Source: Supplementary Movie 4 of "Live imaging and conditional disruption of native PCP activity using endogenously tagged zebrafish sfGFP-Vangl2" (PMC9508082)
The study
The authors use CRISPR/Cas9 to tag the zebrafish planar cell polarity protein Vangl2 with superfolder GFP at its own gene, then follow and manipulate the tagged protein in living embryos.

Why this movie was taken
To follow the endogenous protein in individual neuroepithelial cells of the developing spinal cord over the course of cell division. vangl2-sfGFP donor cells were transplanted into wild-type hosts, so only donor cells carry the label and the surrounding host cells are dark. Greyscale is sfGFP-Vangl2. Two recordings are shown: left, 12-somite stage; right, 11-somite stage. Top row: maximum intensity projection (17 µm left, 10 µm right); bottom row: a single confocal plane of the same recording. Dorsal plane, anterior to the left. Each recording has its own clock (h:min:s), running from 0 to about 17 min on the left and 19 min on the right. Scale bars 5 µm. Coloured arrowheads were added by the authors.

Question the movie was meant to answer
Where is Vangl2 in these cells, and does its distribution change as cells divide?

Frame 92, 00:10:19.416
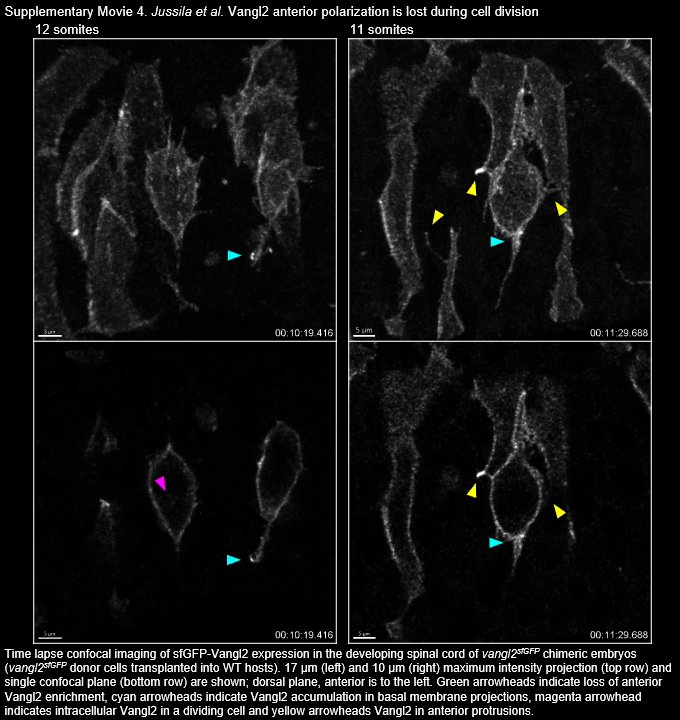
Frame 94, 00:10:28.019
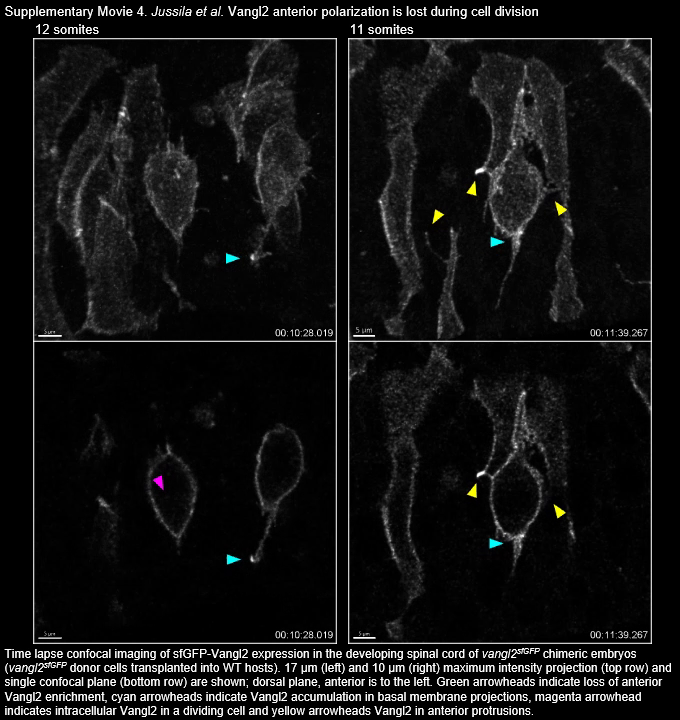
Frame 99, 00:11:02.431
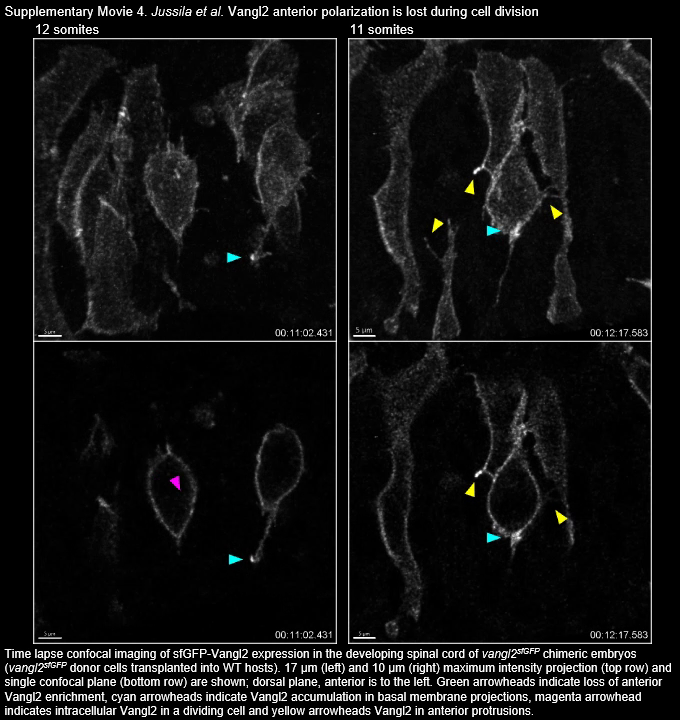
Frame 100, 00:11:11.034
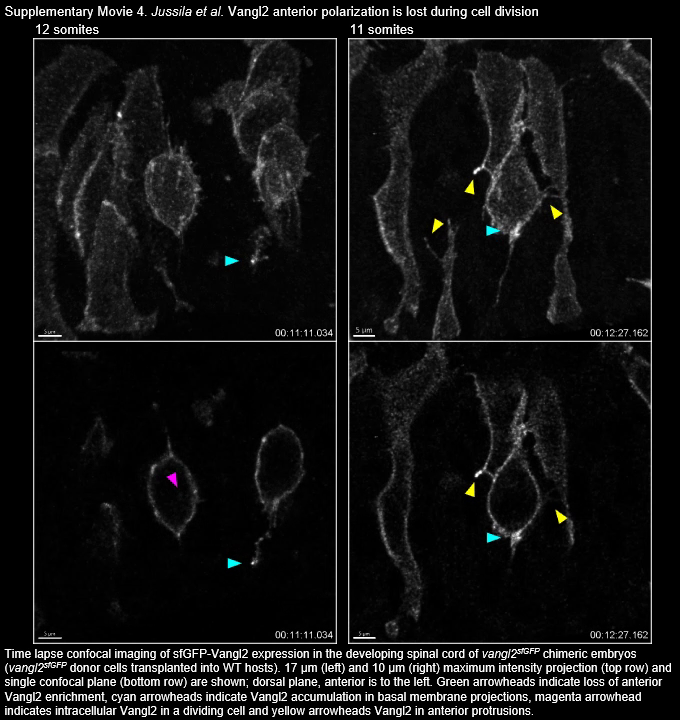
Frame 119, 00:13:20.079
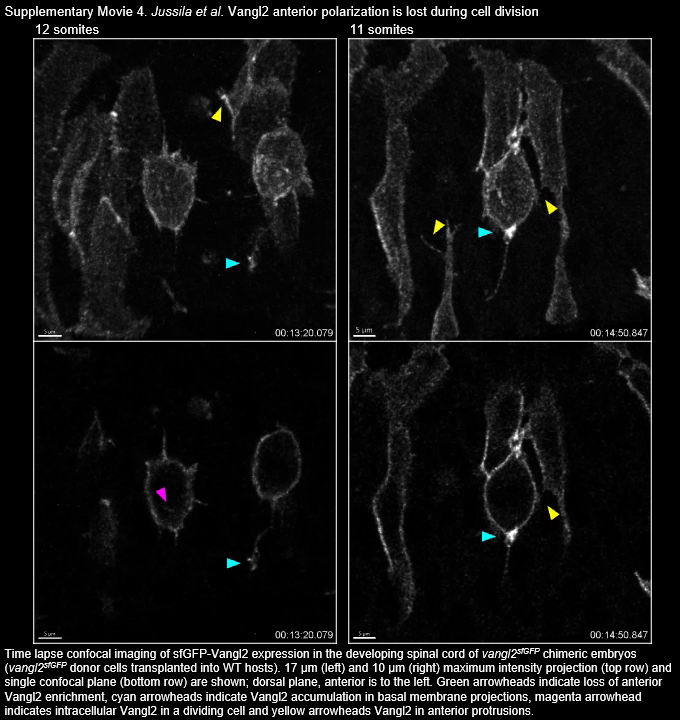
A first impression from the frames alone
A nearly circular cell keeps anterior Vangl2, while its neighbour lost the bias at a less rounded stage. In the single planes the posterior cell becomes an oval and then almost circular, while its anterior edge stays about 1.4 to 1.6 times as bright as its posterior edge. It falls to about 1.3 late and stays undivided. The marked cell reached parity as a teardrop and later divided. Bias loss therefore does not track roundness alone. A cell-cycle signal, with the two cells at different phases, could release Vangl2; that cause is inference. The authors' heading (polarization lost during division) does not separate shape from cycle stage.

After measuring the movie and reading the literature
Vangl2 front bias fades as cells round
One rounding cell in a zebrafish spinal cord kept more of the polarity protein Vangl2 on its front side than two other cells did at a similar roundness, but the bias then shrank as it became a ball, in line with what the authors already report.

What could not be tested comes first. The film has no chromatin marker and no plain membrane label, rounding was not manipulated, and the posterior cell never divides on film. The proposed cause, a cell-cycle signal, is therefore untested.

Planar polarity in the neural keel puts Vangl2 on the front of each cell. The source says this bias is lost when cells round for division. The first reader thought a second cell stayed front-biased although nearly circular.

The recording holds 24 distinct time points. I traced the membrane in the single plane. While the posterior cell is oval (roundness 0.55-0.66, frames 94-113) its front/back ratio is 1.45-1.68, with all four intervals above 1. As it becomes near-circular the ratio is 1.35 and 1.31, then falls through 1.24 to 1.13, with intervals including 1 from frame 139. A daughter cell gives 1.07-1.17 and the Movie 3 dividing cell 0.99-1.20, with LifeAct at 0.94-1.30. The phrase '1.4 to 1.6 as it becomes almost circular' thus merges an oval and a round stage. The bias shrinks with rounding, as the authors wrote. Whether it reaches zero depends on the measure: peak ratios stay at 1.25-1.47 and a mask method gives 1.12-1.37 late.

One part survives, narrowly. At roundness 0.5-0.7, 1 of 3 traced cells is clearly front-biased; the marked cell reads 0.91-1.22 and the right-hand cell 1.11-1.21. These cells do not share one shape threshold in the single plane. Three results weigh against making more of it: projection ratios mostly overlap between the two left cells (1.06-1.50 against 0.94-1.21), the posterior ratio dips to 1.17 at frame 81 and rebounds, and its strongest asymmetry points toward the basal pole rather than straight front-to-back.

Why the cells differ is inference. The posterior cell starts as or more polarised and may simply be slower. A set lead time before division is also allowed: the marked cell lost its bias about 7 minutes before its furrow, and the posterior cell is near the end of its decline with no division yet. Two cells cannot decide this. No other movie repeats the finding (0 of 3; one testable cell).

In print, the source reports loss on rounding without a time course (Figs 2 and 3; supplements by keyword). Persistence of asymmetry into some early mitoses is reported for Celsr1 in mouse skin, and a Rho-kinase test of rounding exists for E-cadherin in flies. This is a modest variant of a reported result. Many cells with a chromatin and a membrane marker would settle it.

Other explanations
1. Cell-cycle signal rather than shape (first reader). For: the marked cell reaches about 1 at f67, some 7 min before its furrow (f126-133); the posterior cell nears 1.1-1.2 at f139-152 with no division by 17:04, so a fixed lead time is allowed. Against / missing: two cells, no cycle marker, second division not seen. About 12%; not excluded.
2. Single-plane sampling of a patchy or tilted membrane. For: the f81 dip and rebound; projection ratios that mostly overlap between the cells; LifeAct sector ratios up to 1.30; strongest axis toward the basal pole. Against: four consecutive oval-stage intervals above 1 and agreement of two single-plane methods; the projection mixes grazing membrane and other cells. About 15% as the main source of the difference between the two cells.
3. Overlap with another donor cell: one lies anterior-apical in the projection, but outside-edge signal in the plane is about 2-3 grey levels on both sides. About 3%.
4. Bleaching, saturation or drift: bleaching and drift act on both sides of a cell at one time; clipping affects only the brightest spots and would lower, not raise, the ratio. Unlikely (inference).

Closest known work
Nearest: PMC9508082 (source; opened). Same movie, same end point (asymmetry lost on rounding). It also cites loss of exogenous Prickle-GFP asymmetry on zebrafish neuroepithelial division, and mouse epidermis studies in which PCP proteins are internalised or persist polarised in mitosis. Left as new: only a per-cell time course showing that one cell kept its bias to a greater roundness than another.
PMC5431842 (opened): mouse skin, fixed; Celsr1 N-terminal staining is clearly asymmetric in some early-stage, PH3-staged mitoses. Same: PCP asymmetry can outlast mitotic entry in some cells. Differs: protein, tissue, no live time course.
PMC7132200 (opened): fly wing disc; blocking rounding through Rho-kinase blocks mitotic E-cadherin loss. Same question of shape against cycle, different protein.
PMC4467192 (opened): Xenopus neural plate Vangl2 anterior polarity; no division time course in the passages read.
PMC1417047 and PMC3008569 (tried): not in the open collection. Known papers on mitotic PCP internalisation and Plk1 did not come up in the searches.

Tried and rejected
Mask-based roundness and edge sectors: the basal tail distorted roundness, so replaced by polar ridge tracing; its ratios are still reported. First tracing runs printed no numbers, and a check leaked onto the panel border; rerun with the panel masked. Daughter and Movie 3 cells as controls for optical shading gave an offset of about 1.0-1.2. Projection ratio is contaminated by overlapping cells and grazing membrane, but it went against the oval-stage difference and is kept as a caution. Donor overlap as the cause is not supported by outside-edge signal.

